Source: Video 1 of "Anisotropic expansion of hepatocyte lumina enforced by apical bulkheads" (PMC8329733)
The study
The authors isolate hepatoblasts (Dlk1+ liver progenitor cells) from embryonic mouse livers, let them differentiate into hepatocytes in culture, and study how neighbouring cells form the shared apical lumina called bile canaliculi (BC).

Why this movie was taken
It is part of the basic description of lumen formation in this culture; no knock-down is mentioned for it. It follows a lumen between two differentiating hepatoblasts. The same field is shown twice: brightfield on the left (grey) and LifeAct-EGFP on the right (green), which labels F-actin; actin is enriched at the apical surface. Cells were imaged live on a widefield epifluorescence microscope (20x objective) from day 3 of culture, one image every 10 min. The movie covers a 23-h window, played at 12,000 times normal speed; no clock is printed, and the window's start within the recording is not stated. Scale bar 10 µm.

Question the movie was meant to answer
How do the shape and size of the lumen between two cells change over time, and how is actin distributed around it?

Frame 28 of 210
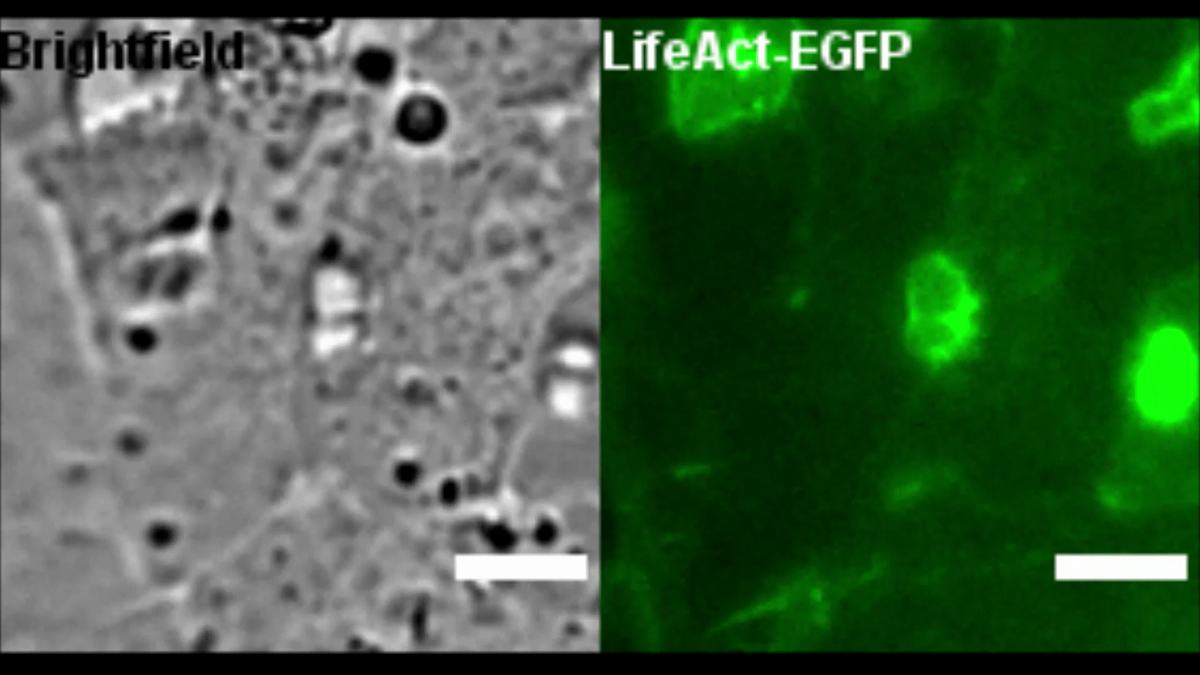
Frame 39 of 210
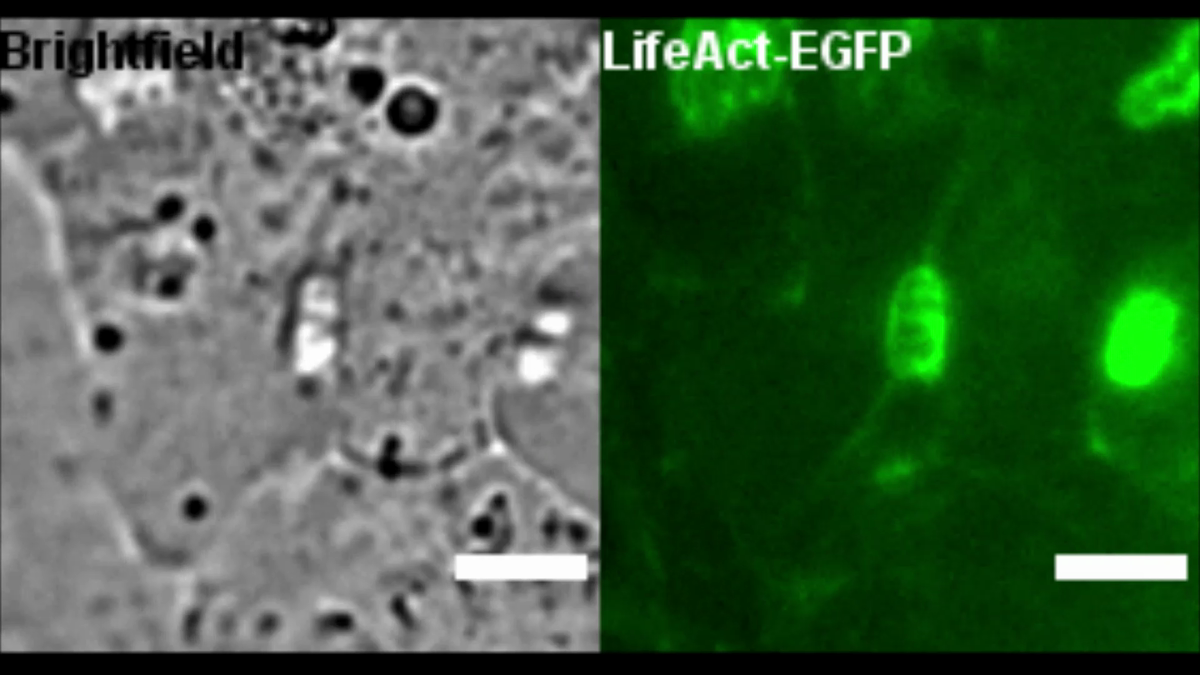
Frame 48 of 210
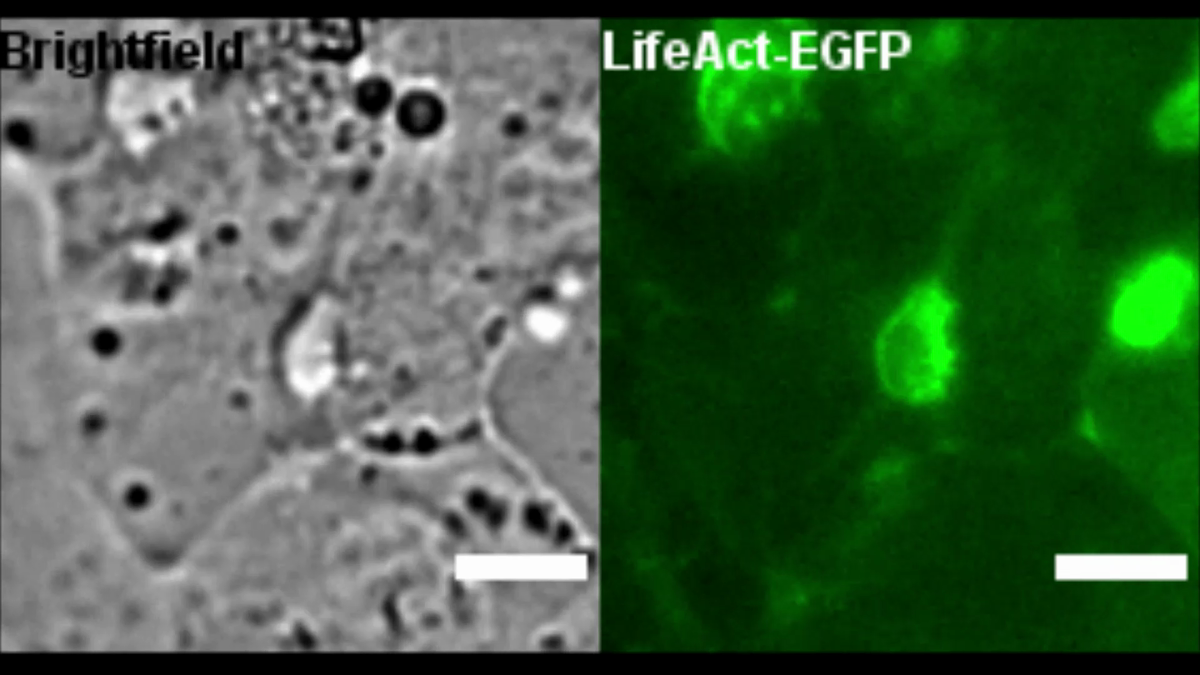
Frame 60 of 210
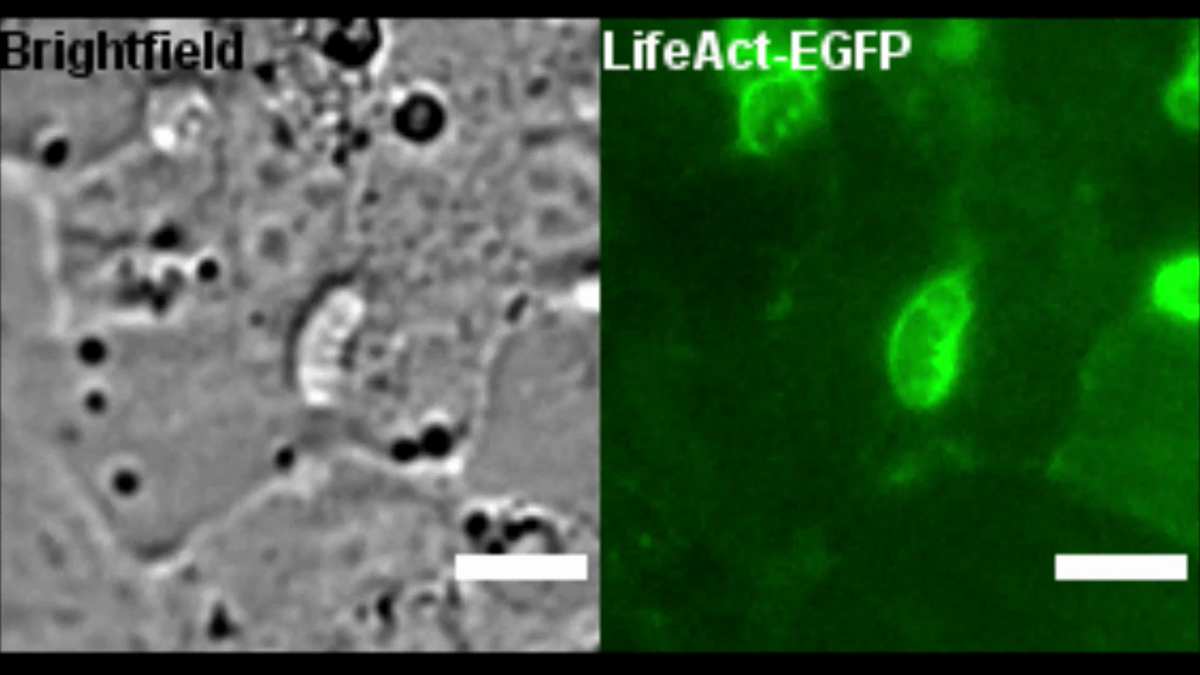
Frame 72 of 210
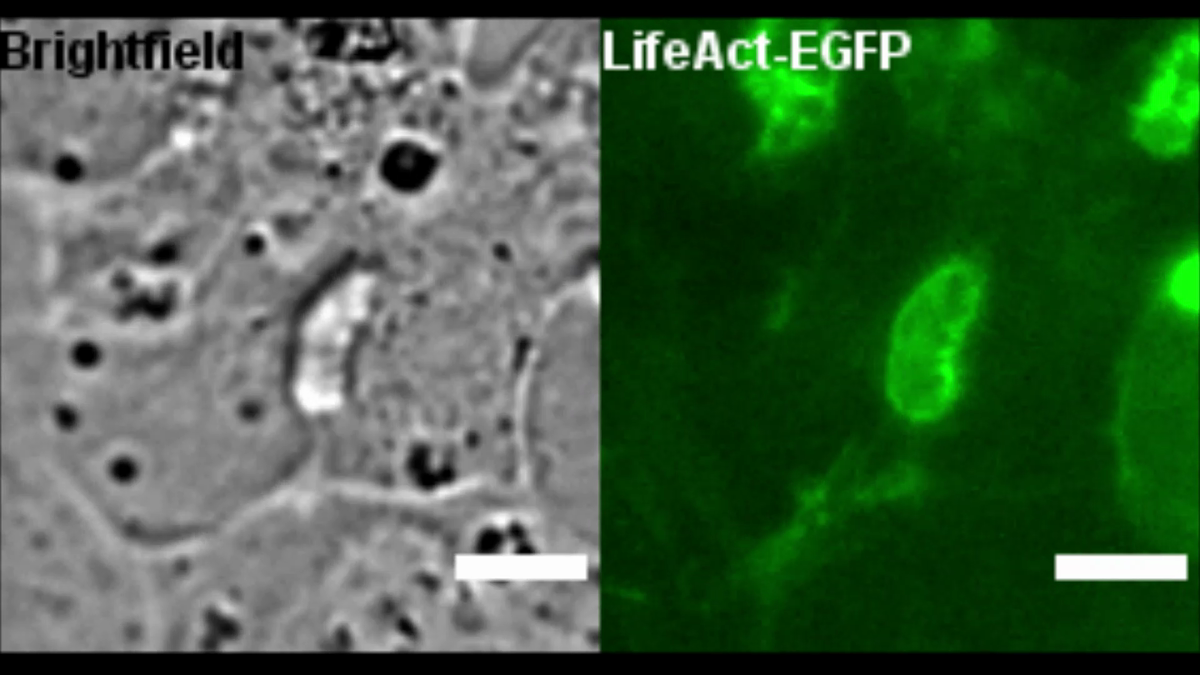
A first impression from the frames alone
Transverse actin folds are transient and recur in several cycles within one lumen. Seen: cross-strands form by 28-39, fade around 42-54, return as loops and ribs at 130-150, become a one-sided comb at 168-174, reduce to a few coarse dots at 178-186, clear from the middle at 189-192, reappear as bars at 195-204, and mostly clear from the middle by 210. Dark bands in the brightfield lumen broadly follow. Established: such structures are probably junction-linked apical bulkheads. Inference: if so, they can be dismantled and rebuilt within tens of minutes, which implies rapid local junction and actin remodelling. Focus change alone is a weaker explanation, since one region clears while another is ribbed (189).

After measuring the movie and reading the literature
Liver-cell lumen cross-walls vanish in a bulge, then reform
In one growing bile channel between two liver cells, actin-rich cross-walls are lost on one side while the channel bulges and reappear within about half an hour, an event the source paper already shows for this same movie.

A bile canaliculus grows between two hepatoblasts, with actin-rich cross-ribs. The first reader saw these come and go in several cycles and inferred rebuilding within tens of minutes.

First, what cannot be settled: whether folds and their junctions are taken apart, or only tilt out of view, needs 3D imaging with a junction marker. This is one widefield plane.

What is seen is one clear event in one lumen. The movie holds 140 unique images 10 min apart. I straightened the lumen and followed each half. From about f130 to f187 ribs sit mainly on the left. As the right wall bulges, mid-lumen width rises from 6.1 to 9.3 um and left-half peaks fall from 4.8 to 2.0. The left rib index drops from 0.16 (f187) to 0.03 (f190-192) and is back to 0.08-0.10 by f196-199, while width returns to 5.8 um by f205. The ends stay ribbed and sharpness outside the lumen is steady, so whole-field defocus does not explain it.

Several measurements limit this. The left index is just as low at f118-127 without a bulge. The right half does not clear; it becomes more structured. Brightfield stripes fall and return with the bulge but are weak again at f202-210 when actin ribs are present. Width and rib index correlate weakly (r = 0.24, 0.34). Early strands at f22-42 are visible, but their index barely differs from later frames, and f73-100 is faintly ribbed, not empty. So several cycles are not established. Nor is there one turnover time: 2 of 81 left-half tracks (290 and 370 min) outlast the null of 221 min, while 44 of 81 last under 30 min and may be noise.

The best reading is apical bulkheads that lost their span on the bulging side, shrank, vanished and reformed. Their identity comes from the papers; junction parting and pressure are inferred.

The source paper reports this event from this movie. Fig. 1d' shows bulge and recovery, and the text says stripes were lost and new ones formed as the tube recovered; Rab35-marked connections are 'dynamically remodeled'. A later study calls bulkheads 'constantly remodelled' and describes their loss as canaliculi swell.

No other movie opened shows the full loss and return. Video 4 shows a round lumen becoming a striped tube; the knock-down lumen stays round.

A 20-30 min actin rise as the bulge narrows is left over: seen once, possibly optical. The main finding is already published.

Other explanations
1. Whole-field focus drift: about 3%. Sharpness and cytoplasm steady, adjacent segments ribbed.
2. Local tilt or rotation carrying intact folds out of a single widefield plane (NA 0.5): about 20%. For: bulkheads arise from the top or bottom and the lumen is tortuous; right-half structure rises as left-half falls, as a rotation could give. Against: change coincides with the bulge and brightfield falls with actin at f181-192. Not excluded.
3. Stretching of folds as the lumen widens, as a contributor to either: about 20%. For: rib number falls as width rises. Against: stumps get brighter (0.18 at f183-186) before vanishing.
4. Repeats, compression or display scaling: about 1%; repeats removed.
5. Several true cycles, the first reader's reading: about 10%. For: index falls and rises again at f109-132 without a bulge, and early brightfield bands weaken. Against: weak LifeAct changes, not separated from noise.

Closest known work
Nearest: PMC8329733 itself (opened): the same movie, the same loss and re-formation. Left as new: only rough track durations, from 2 tracks.
PMC10481669 (opened at passages): time-lapse of primary hepatocytes, bulkheads 'dynamic and constantly remodelled'; under DCA, cycles of swelling and collapse, with bulkheads protruding less deeply until they disappear. Same sequence; differs in cell source and drug treatment.
PMC9930133 (opened at passages): bulkheads contain actomyosin and adherens junctions, are under tension, persist on acute microinjection; ablation gives local expansion. Mechanics, not spontaneous rebuilding, in the passages read.
PMC11607689 (opened at passages): bulkhead loss with isotropic lumen expansion.
PMC4867683 (search listing only, not opened): spontaneous canalicular contractions with ROCK/MLCK control.

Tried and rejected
Whole-lumen rib index: 0.03-0.11 throughout, with mask jumps at f153-180; it did not show cycles. Replaced by half-lumen kymographs from the lower tip; the mask takes in out-of-focus debris at the upper end from about f108, so only the lower 20 um was tracked. Width-rib correlation weak (r = 0.24, 0.34). Right-half tracks no longer than null; most left tracks short. My first draft said ribs persist for hours in general, that brightfield simply follows actin and that the actin rise precedes narrowing; the numbers do not support those, and they are withdrawn. Focus, saturation and repeats rejected as causes for f187-196. PMC8441857 not available.

